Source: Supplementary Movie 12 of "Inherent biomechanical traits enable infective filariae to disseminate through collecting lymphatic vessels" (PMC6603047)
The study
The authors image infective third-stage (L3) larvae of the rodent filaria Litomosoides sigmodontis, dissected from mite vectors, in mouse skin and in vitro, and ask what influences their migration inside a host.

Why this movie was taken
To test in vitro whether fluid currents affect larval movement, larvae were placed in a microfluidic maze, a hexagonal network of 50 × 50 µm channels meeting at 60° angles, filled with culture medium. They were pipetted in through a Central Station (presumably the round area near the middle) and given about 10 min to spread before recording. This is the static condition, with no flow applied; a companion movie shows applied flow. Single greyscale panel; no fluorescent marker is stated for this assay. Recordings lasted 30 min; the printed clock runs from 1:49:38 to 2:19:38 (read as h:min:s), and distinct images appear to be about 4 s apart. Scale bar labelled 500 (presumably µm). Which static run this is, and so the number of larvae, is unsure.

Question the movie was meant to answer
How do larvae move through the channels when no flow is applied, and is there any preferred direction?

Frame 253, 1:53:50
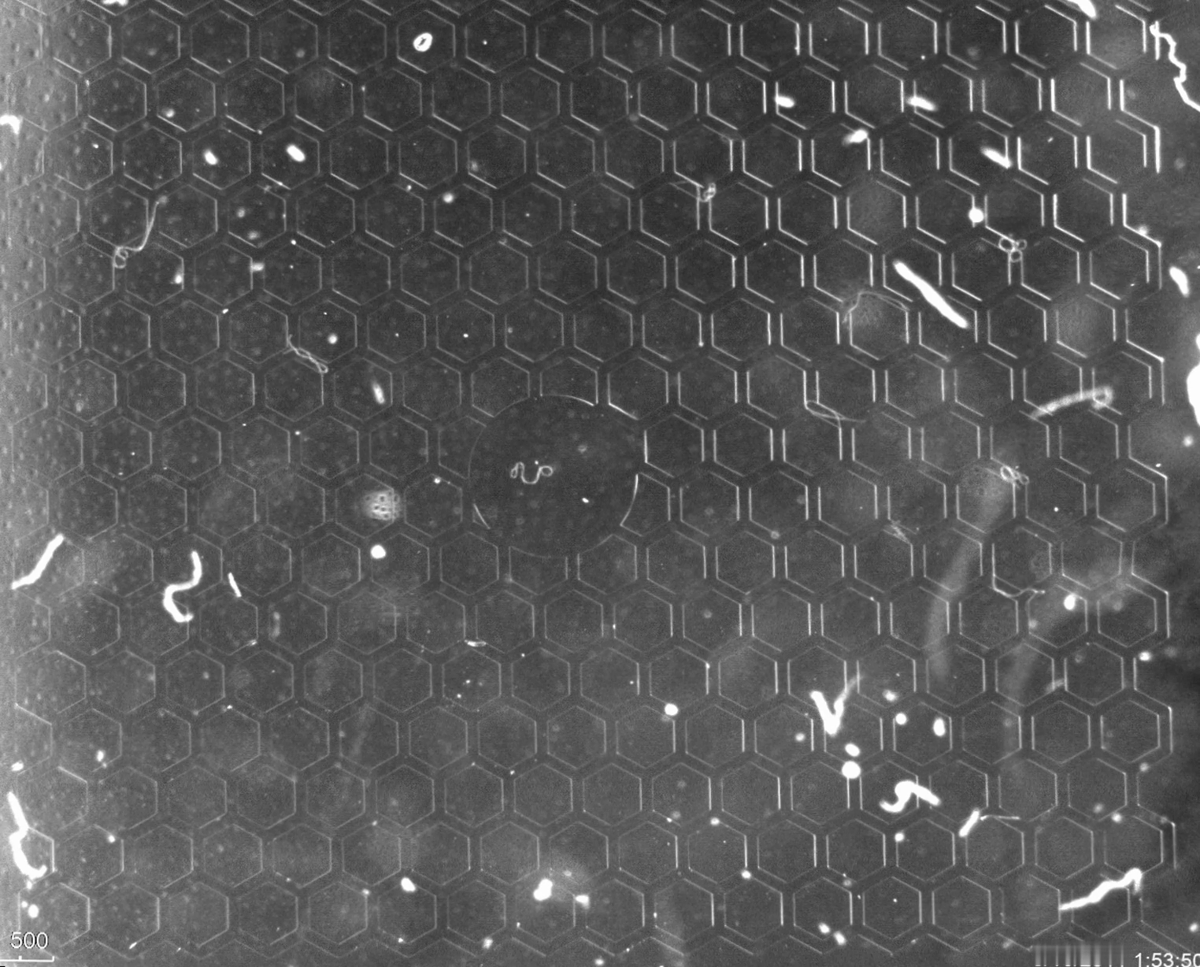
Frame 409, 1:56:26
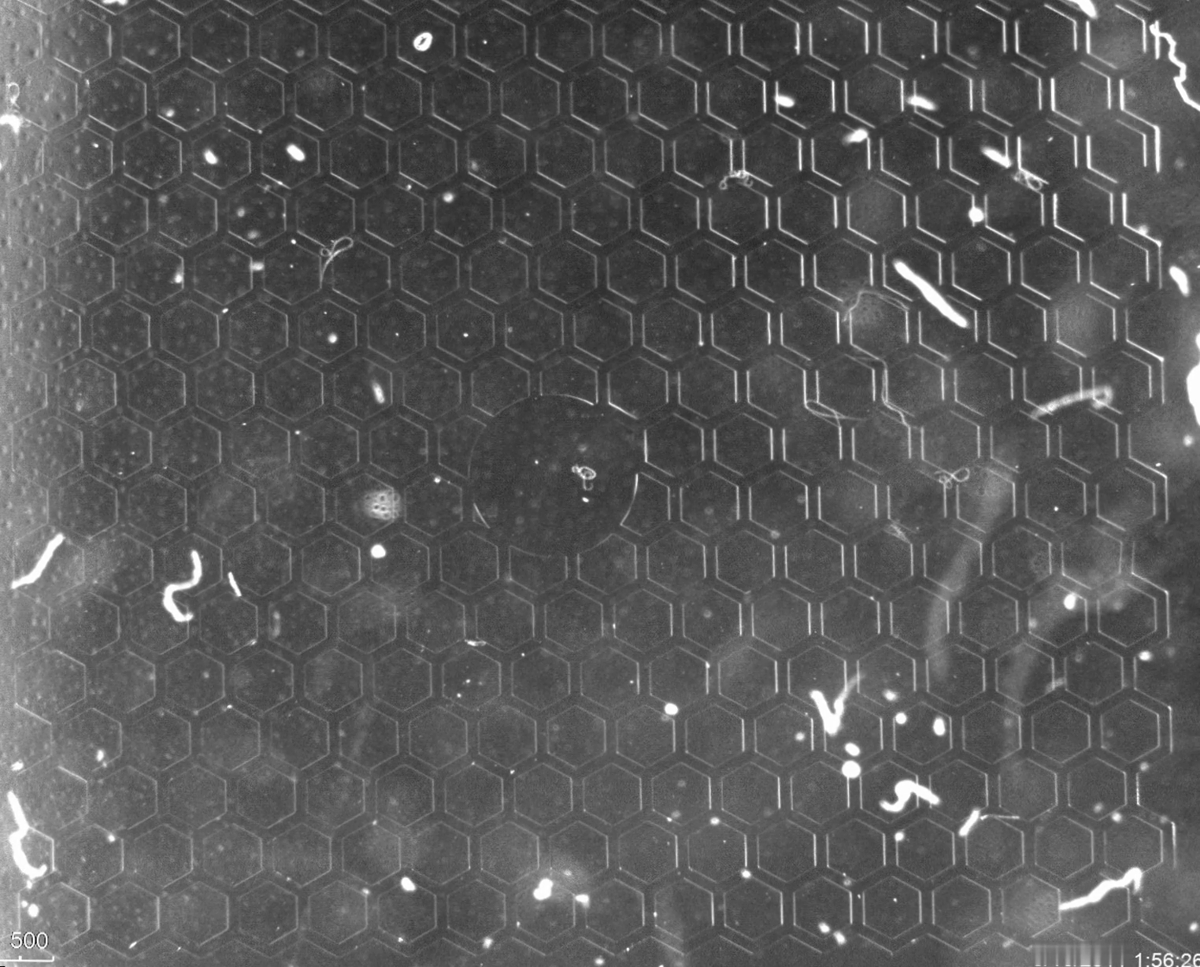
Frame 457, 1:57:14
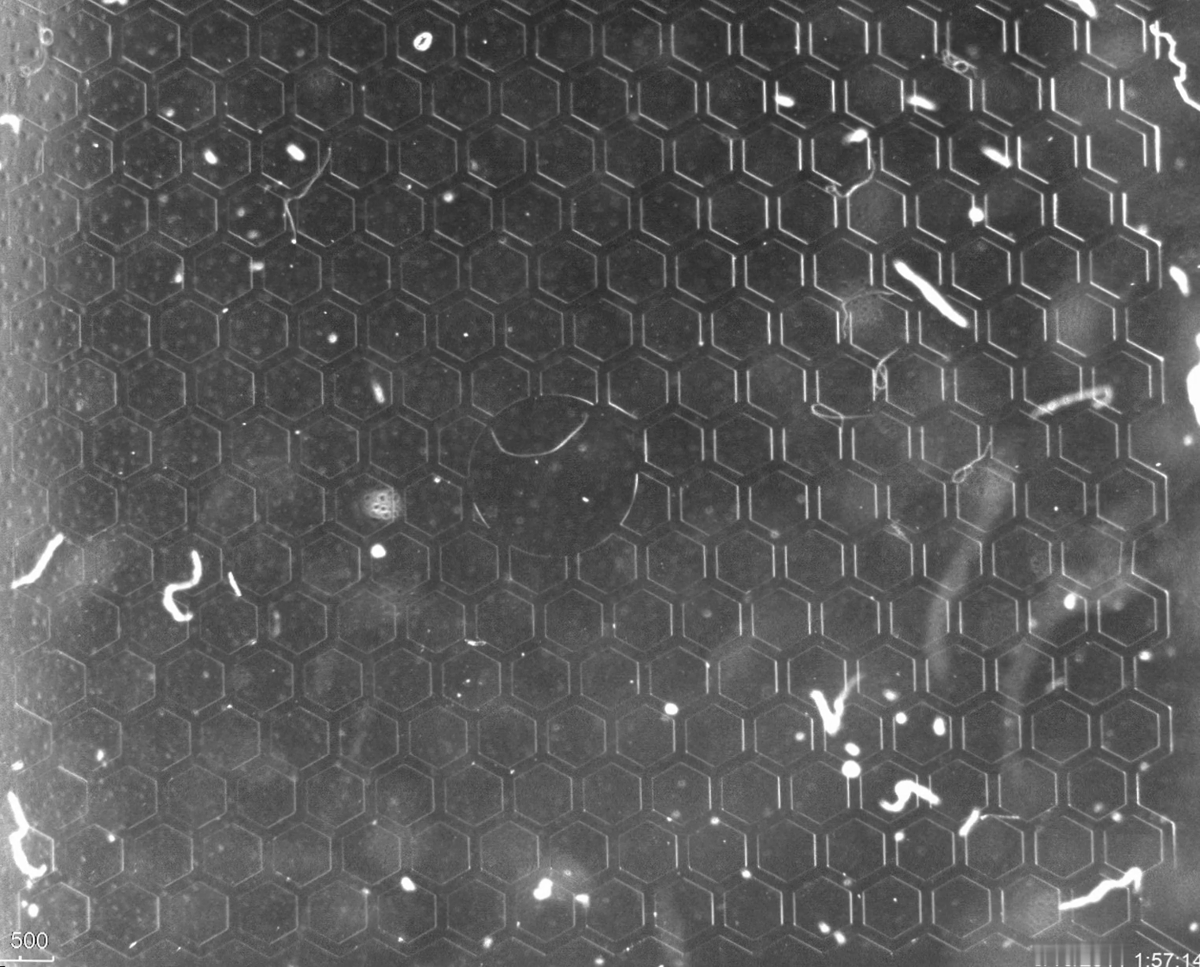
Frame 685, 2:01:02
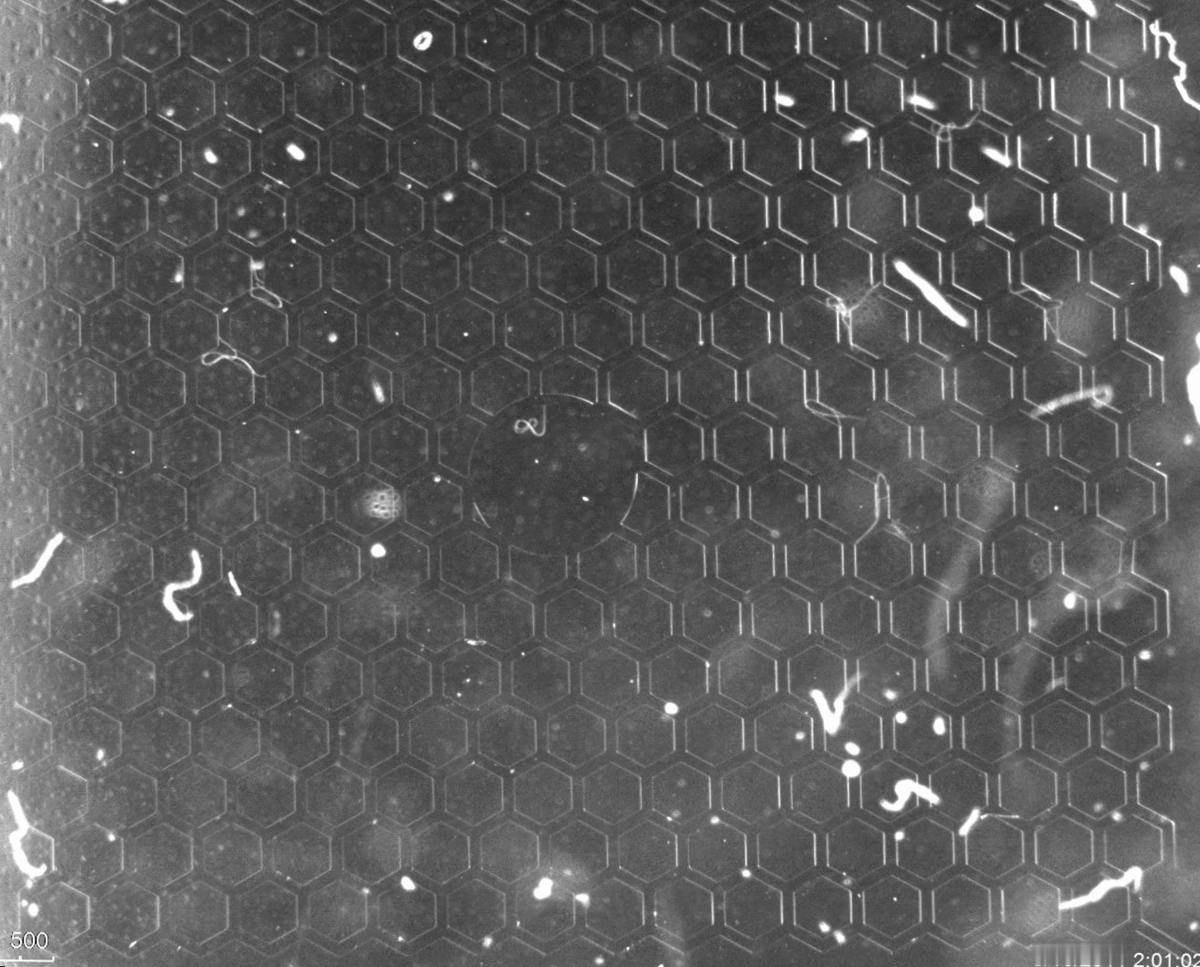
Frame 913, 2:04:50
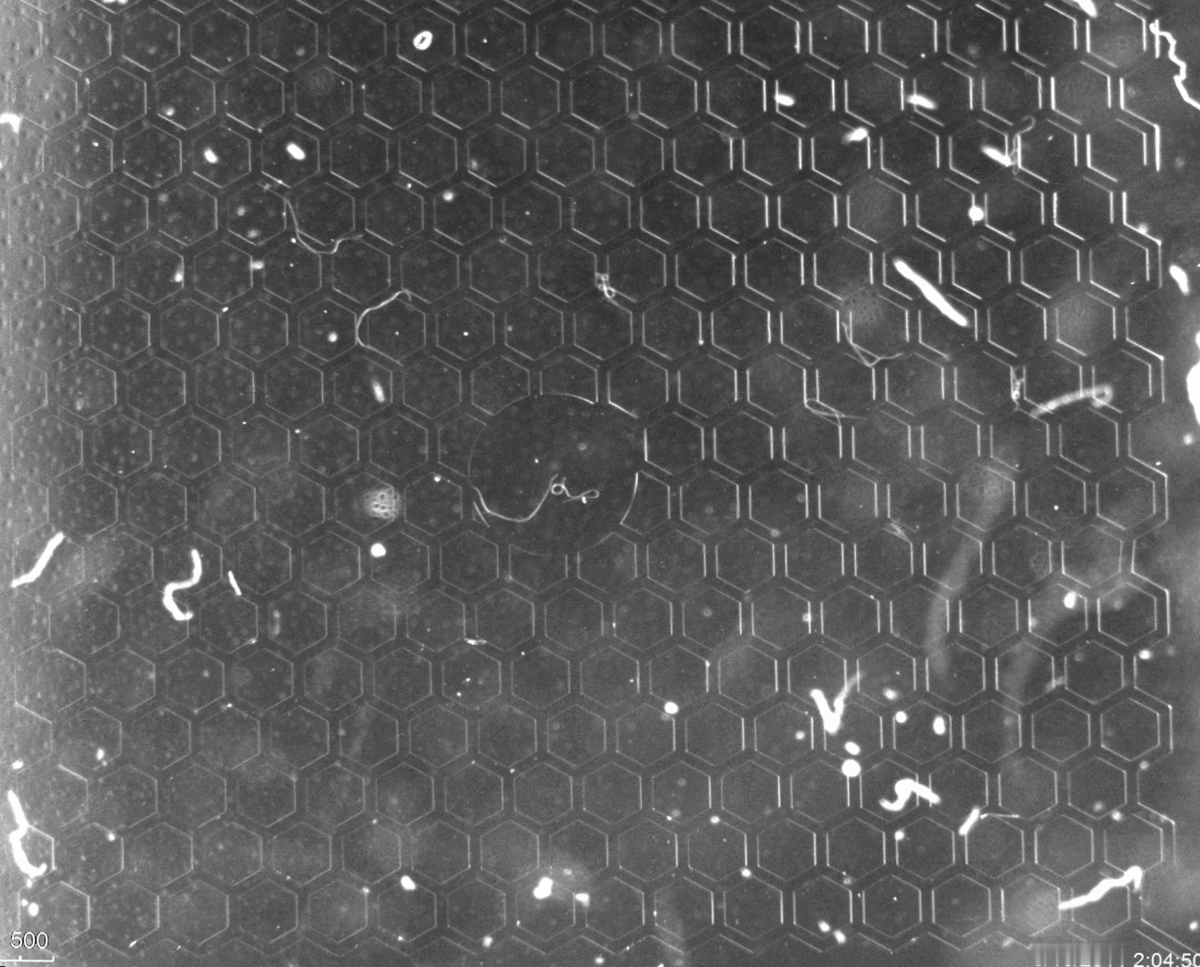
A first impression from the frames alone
Larvae enter the open chamber and are not seen leaving: occupancy rises from one to three. Seen: after an early exit and a return (a larva is back inside by about 1:52:42), a second larva enters at about 2:04:42 and a third at about 2:13:06. None is seen leaving before the end. All keep coiling, stretching and touching the rim. The larva that left early shows that exit is possible. Established: undulating nematodes gain more thrust when they have something to push on. Inference: a widening in a channel network may act as a one-way trap for L3s, because channels feed larvae in and the chamber releases them slowly. If so, vessel widenings or tissue pockets could retain larvae without any chemical cue. Attraction, entanglement or few exits are alternatives, and three entries are few.

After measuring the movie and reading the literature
Open chamber holds parasite larvae in still fluid
In one movie of still fluid, three thread-like parasite larvae that wandered into the round open chamber of a maze kept writhing there until recording ended 7 to 27 minutes later, whereas larvae usually left equal-sized stretches of narrow channel within about a minute.

Two limits come first. There is one static movie with three larvae retained, and the cause cannot be tested with it. The flow movie does not serve as a control: under the matched depth criterion its larvae hardly entered the chamber, so my earlier contrast with flow is withdrawn.

Filaria larvae were loaded into a maze of narrow channels through a round open port and filmed for 30 min without flow. The reader's count is right. The chamber held one larva, was empty at frames 105-181, regained one at 185, a second at about 900 and a third at about 1405. All three entrants were still inside at the end. One earlier stay had ended in a complete exit, so 1 of 4 stays ended. Drift and repeated frames do not explain the steps.

That is unusual for this movie. One exit in about 50 larva-minutes compares with 93 departures in 115 larva-minutes from equal-sized discs over channels. Only 1 of 112 channel visits reached 6.6 min, against 3 of 4 chamber stays. Entries were not more frequent than visits to a channel disc, so occupancy rose by slow exit, not attraction. Against this, near-motionless larvae also stayed at one channel site, and the discs share a few larvae. The chamber larvae were active and put an end into a mouth and drew back.

Chance was tested with simulations. Speed-matched point walkers reached the observed occupancy in 2% of runs. Body-length chains did so in 1.7-25%; the high values came from chains much slower than the larvae. No model gave both fast channel departure and slow chamber exit, but a passive body-length effect is not excluded.

The likely cause, inferred, is that a wide space removes the side walls a larva pushes against. The source paper says this of fluid pockets in gel and skin, and its Movie 3 shows one such larva. C. elegans moving ten times faster among posts is the same principle. The paper uses the chamber as a loading port and, in the text, Fig. 4 and supplements looked at, gives no entry, exit or dwell counts.

What is left as new is modest: larvae entered a widening by themselves and stayed although its exits were open. 'One-way trap' overstates it, and vessel widenings are untested. The deciding test is exit rate in chambers of several diameters, with and without posts, over repeated static runs.

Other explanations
1. Chance and passive geometry, including body length: about 28%. Speed-matched point walkers (60-s displacement 80-87 px, larvae 89 px) left the chamber 1.5 times more slowly than discs, and 2% of runs reached 50 larva-min (a check for others). Body-length chains gave 1.7-25% of runs at 50 larva-min and 1.7-8.3% with three inside at the end. The chains closest in speed (56-62 px) gave 1.7-5%. Those with chamber exit near 0.02/min also moved far too slowly (34 px) and left channels at only 0.11/min. No model reproduced both fast channel departure and slow chamber exit, but chain speed was not fully matched.
2. Attraction to the loading port or to other larvae: about 8%. Against: entry not raised; the first larva stayed about 12 min alone.
3. Fatigue or individually slow larvae: about 5%. For: near-motionless larvae in channels. Against: chamber larvae stay active.
4. Entanglement: about 3%. Against: the lone larva; later ones separate again.
5. Imaging artefact: under 1%. Unmeasured chamber depth or port seal could contribute to 1 or to the main explanation.

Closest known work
PMC6603047 (source; passages opened) is nearest: same larvae, trapped in fluid pockets for want of support. New here: freely moving larvae entered an open chamber with several open mouths by themselves and stayed (3 of 3 to the end), with a same-movie channel comparison.
PMC2430527 (passages opened): C. elegans swims poorly in open liquid and ten times faster among matched posts. Same principle; other species, and no chamber exit count in the passages read.
PMC11222286 and PMC9955654 (abstracts only): theory of exit times of active particles.
PMC12478192 (abstract only): container shape and confined algae.

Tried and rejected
Withdrawn after checking: that flow frees larvae from the chamber. I had counted at least six departures in Movie 11 by eye; with a depth limit scaled from the static test the centroid is in the inner half in 4 decoded frames, two brief runs. Those visits were mostly at the west rim, so they say little about retention.
Artefact from repeated frames or drift; attraction by entry count; entanglement. Control discs first included static glare tracks (0.46/min); filtered, non-overlapping discs give 0.81/min, and other radii and depths 0.48-0.87/min; the loosest depth also registers the early chamber exit. The chamber is 6-8% of fluid area, not used as a null because larvae did not visit the lower half of the maze. Movie 11 lamp-flash frames removed.

